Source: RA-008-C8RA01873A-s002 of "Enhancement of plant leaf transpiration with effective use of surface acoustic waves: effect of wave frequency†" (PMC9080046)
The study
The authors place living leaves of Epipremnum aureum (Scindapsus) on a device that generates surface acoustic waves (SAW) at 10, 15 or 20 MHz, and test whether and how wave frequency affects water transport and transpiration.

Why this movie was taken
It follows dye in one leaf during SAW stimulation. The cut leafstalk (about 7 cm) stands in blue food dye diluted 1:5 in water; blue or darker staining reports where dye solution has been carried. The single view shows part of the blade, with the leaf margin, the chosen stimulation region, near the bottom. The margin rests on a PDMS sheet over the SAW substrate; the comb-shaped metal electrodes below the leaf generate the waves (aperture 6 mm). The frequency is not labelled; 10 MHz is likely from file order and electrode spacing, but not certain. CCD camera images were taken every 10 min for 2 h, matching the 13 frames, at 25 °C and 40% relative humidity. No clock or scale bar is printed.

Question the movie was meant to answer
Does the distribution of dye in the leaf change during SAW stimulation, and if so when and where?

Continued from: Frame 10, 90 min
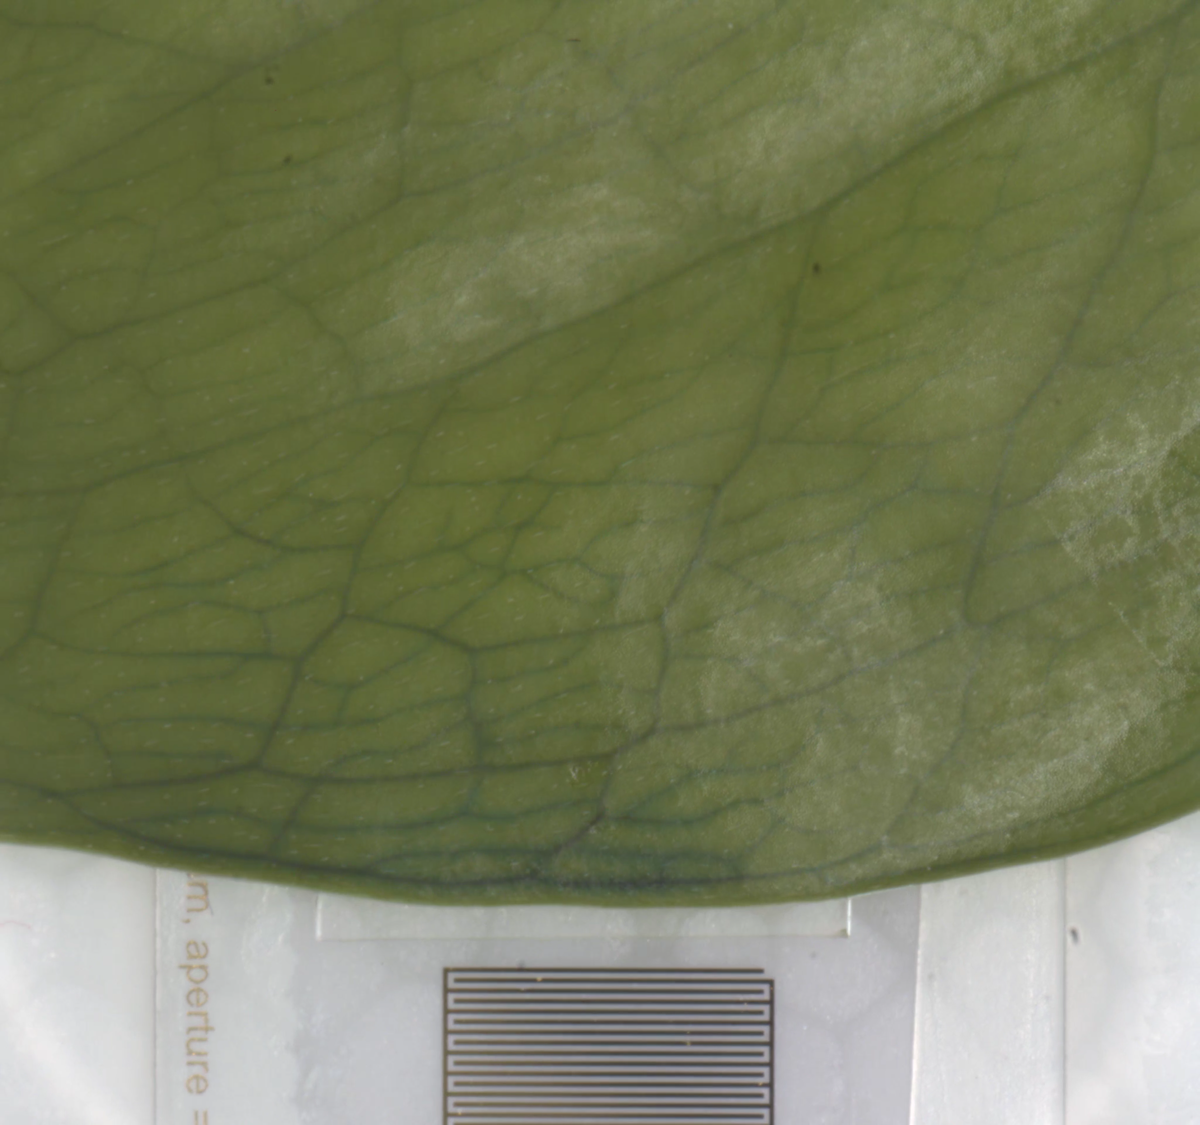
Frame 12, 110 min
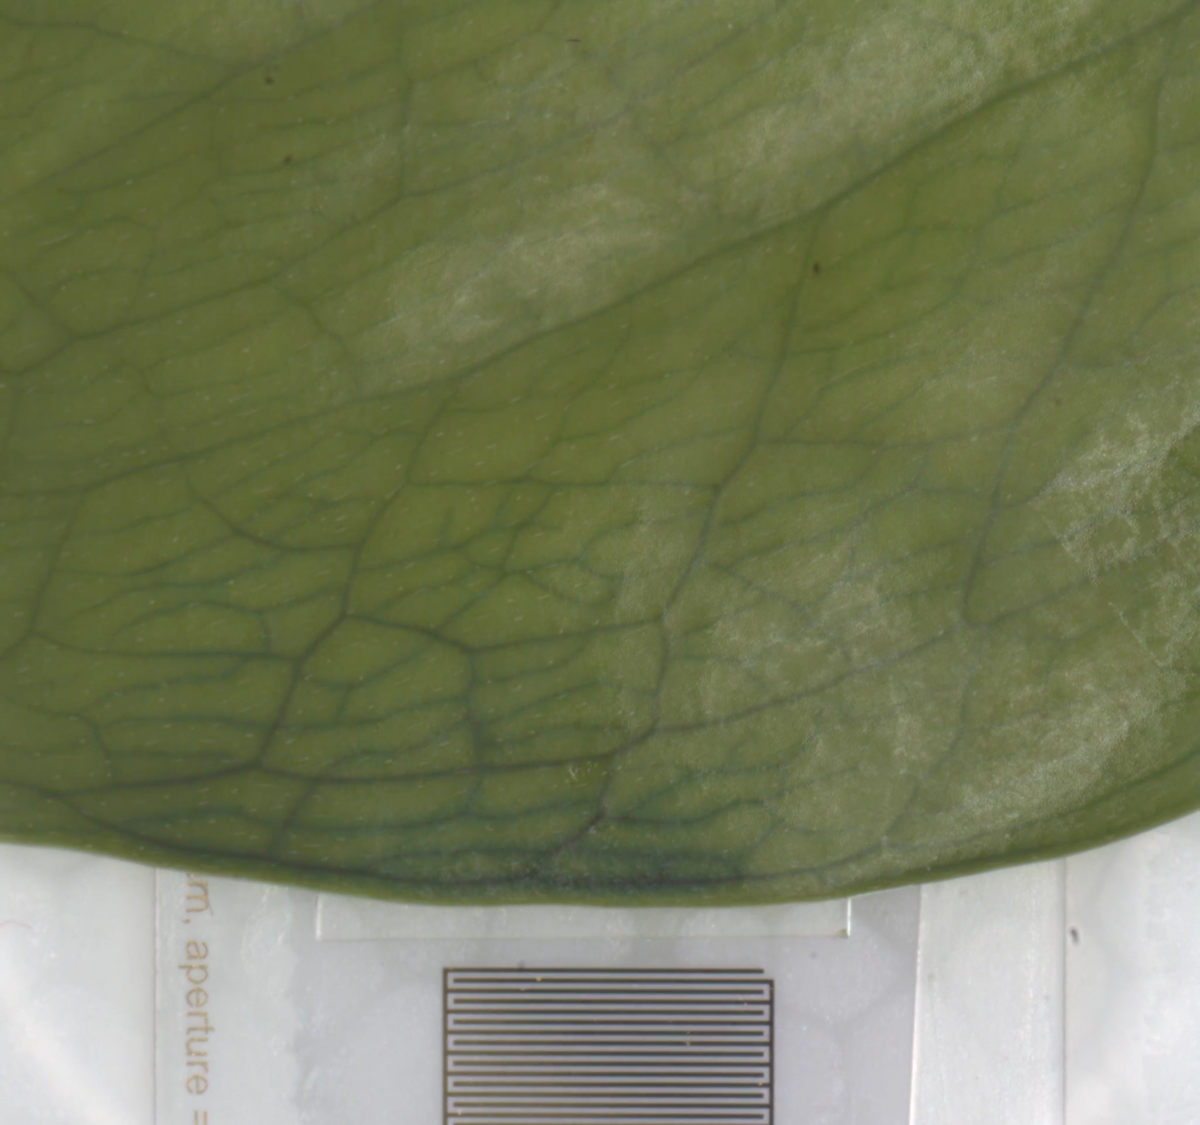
The leaf keeps trapping dye in the tissue around its fine veins at the stimulated edge, and the stained strip is now filling and thickening more than it is lengthening. Through 100 and 110 min the remaining green tissue between the marginal vein and its parallel neighbour darkens, although the pocket on one side of the lateral's junction lags behind. The next parallel veins inward gain broader, softer blue borders, and the outer flank of the marginal vein keeps darkening, leaving only a narrow green rim. This fits dye seeping through the bundle sheath into mesophyll walls and staying there as water leaves, though the movie does not resolve the walls.

The major laterals barely change, so the stain is growing where water is delivered rather than along the supply route. Beyond the abrupt end of the strip, the marginal vein still carries dye but has little stain beside it, so dye supply alone does not explain the patch. Locally enhanced evaporation or SAW-driven liquid movement remains plausible, as does a denser vein mesh. Minor veins well behind the edge also turn bluer, so uptake continues more widely, and the margin shows no wilting.

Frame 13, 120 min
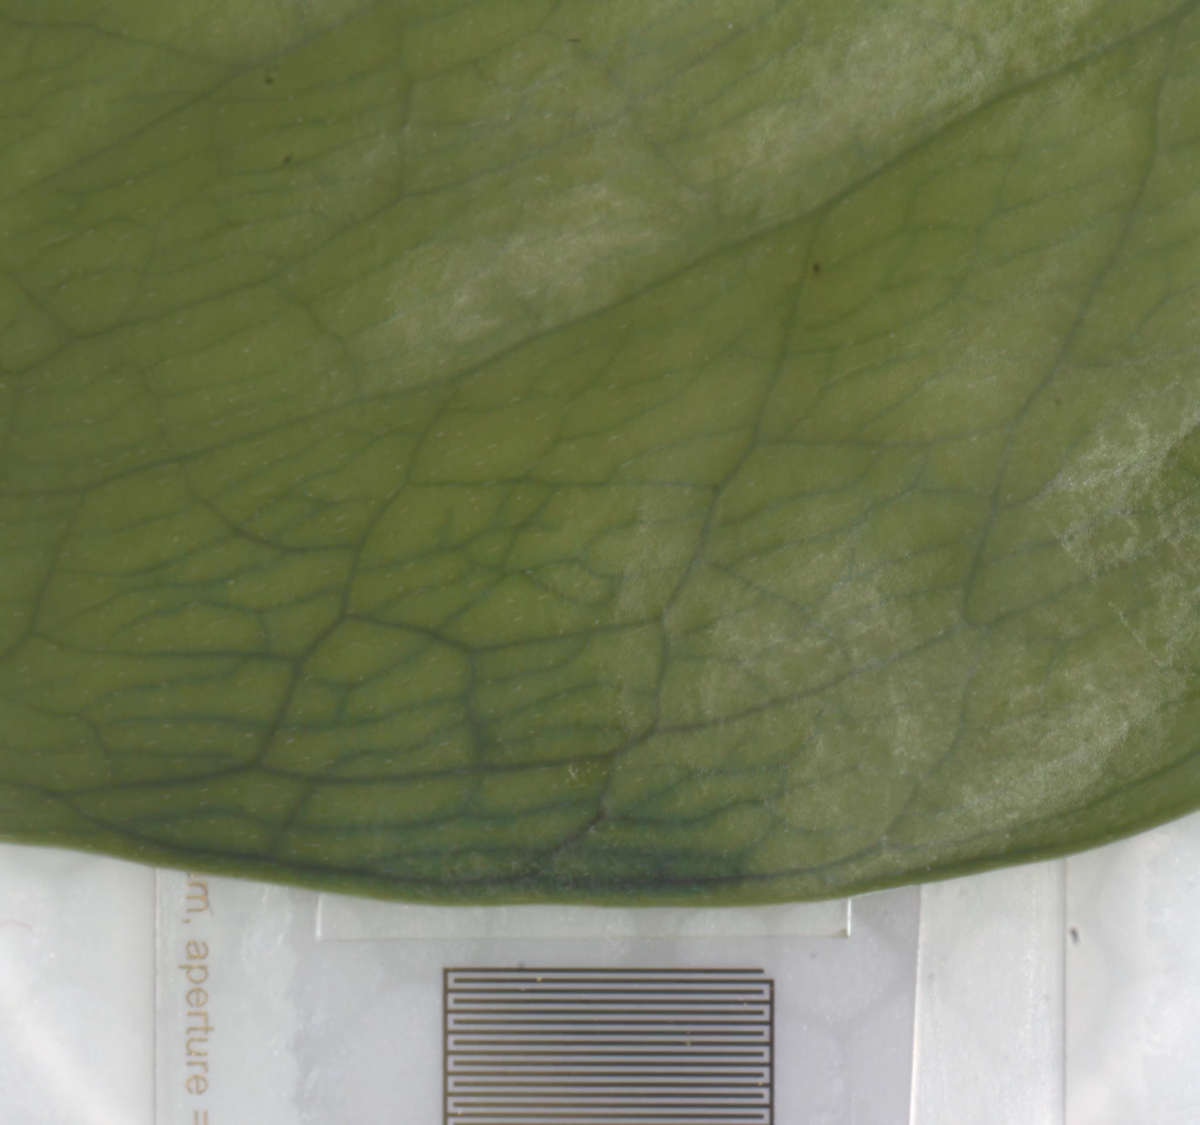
The leaf is still collecting dye at the stimulated edge, and this last step adds about as much stain as a typical 10-min step since 60 min. The strip around the marginal vein darkens and evens out as the last green pocket beside the lateral's junction fills in, and it barely lengthens. Tissue and minor veins just inward turn bluer as well, while the major laterals are essentially unchanged. Accumulation therefore shows no sign of levelling off: dye is still arriving, and water is probably still leaving the mesophyll walls and concentrating it there. The adjoining margin past the strip's abrupt end gains far less.

Over two hours, then, dye distribution did change: it filled the veins across the blade first, then built up in tissue opposite the electrodes from about 50 min. The strip ends abruptly near one edge of the electrode width but tapers past the other, so it matches the wave path only partly. A local SAW effect fits, but without an unstimulated leaf, vein layout or edge evaporation remains possible. The margin stays flat, with no visible wilting.

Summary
This leaf draws water through its xylem as water evaporates from wet mesophyll walls, mainly escaping through stomata. Dissolved dye travels with the stream but cannot evaporate, so stain records accumulated delivery rather than instantaneous flow. At 0 min the veins carry no distinct stain. At 10 min only some laterals away from the margin are slightly darker. By 20 min the laterals and the vein just inside the margin are clearly stained, and by 30 min many minor veins have filled, both near and far from the electrodes. From about 50 min dye builds up most strongly at the margin facing the electrodes. By 70 min the marginal vein has a fringe of short stained spurs, and by 90 min stain spreading from it and its parallel neighbour merges into a strip. Dye has probably passed the bundle sheath and been left in mesophyll walls as water departed. The strip keeps darkening at a roughly steady rate from 60 to 120 min and extends inward around parallel minor veins, while the major laterals change little after 70 min. The margin does not visibly wilt.

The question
Yes, the dye distribution changes, but the movie answers only partly whether SAW causes it. Filling of veins across the blade by 30 min fits ordinary transpiration. Local enrichment opposite the electrodes starts around 50 min, is clear at 70 min, spreads between veins by 90 min and is still rising at 120 min. One end of the strip lies within about 0.5 mm of an electrode edge, but the other tapers several millimetres past the electrode width, and weaker staining appears deeper in the blade. In rose leaves, SAW raised local water delivery well above normal transpiration and more than heating did (PMC5374464), so a local effect through evaporation or liquid movement is credible here; mild heating is not excluded. The paper's two companion movies also show SAW devices and marginal staining, but in one the darkest stain lies mostly outside the electrode width, so position alone is weak evidence. Without an unstimulated leaf or pre-stimulation baseline, vein layout and edge evaporation remain possible, and frequency dependence cannot be judged.

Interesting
First, minor veins gain broad blue borders by 120 min while major laterals stay narrow. Dye may exit mainly where the bundle sheath is most permeable, with thicker tissue sealing large veins. The contrast is clear; the cause is moderately likely, since depth may hide stain. Cross-sections, or an apoplastic fluorescent tracer, would test it.

Second, a weaker bluish patch develops among minor veins well inland and beyond the electrode width, clearest at 120 min. It may mark a naturally strong evaporation site, or stimulation spreading through the blade. I am fairly sure of the patch, unsure of the cause. Unstimulated leaves, stomatal imprints and vibration mapping would separate these.

Third, stain is densest on one side of a lateral's junction with the marginal vein, while a pocket of tissue on the other side, also opposite the electrodes, fills much later. The marginal vein stained before this lateral's last stretch darkened, so the lateral is not the strip's only feeder. Uneven contact with the PDMS, uneven vibration or differing stomatal density could explain the contrast. The rough spot nearby stays fairly green, so a leak through damaged epidermis is unlikely. The asymmetry is clear; confidence in any cause is low. Moving the electrodes along the margin, thermal imaging and stomatal imprints would help.

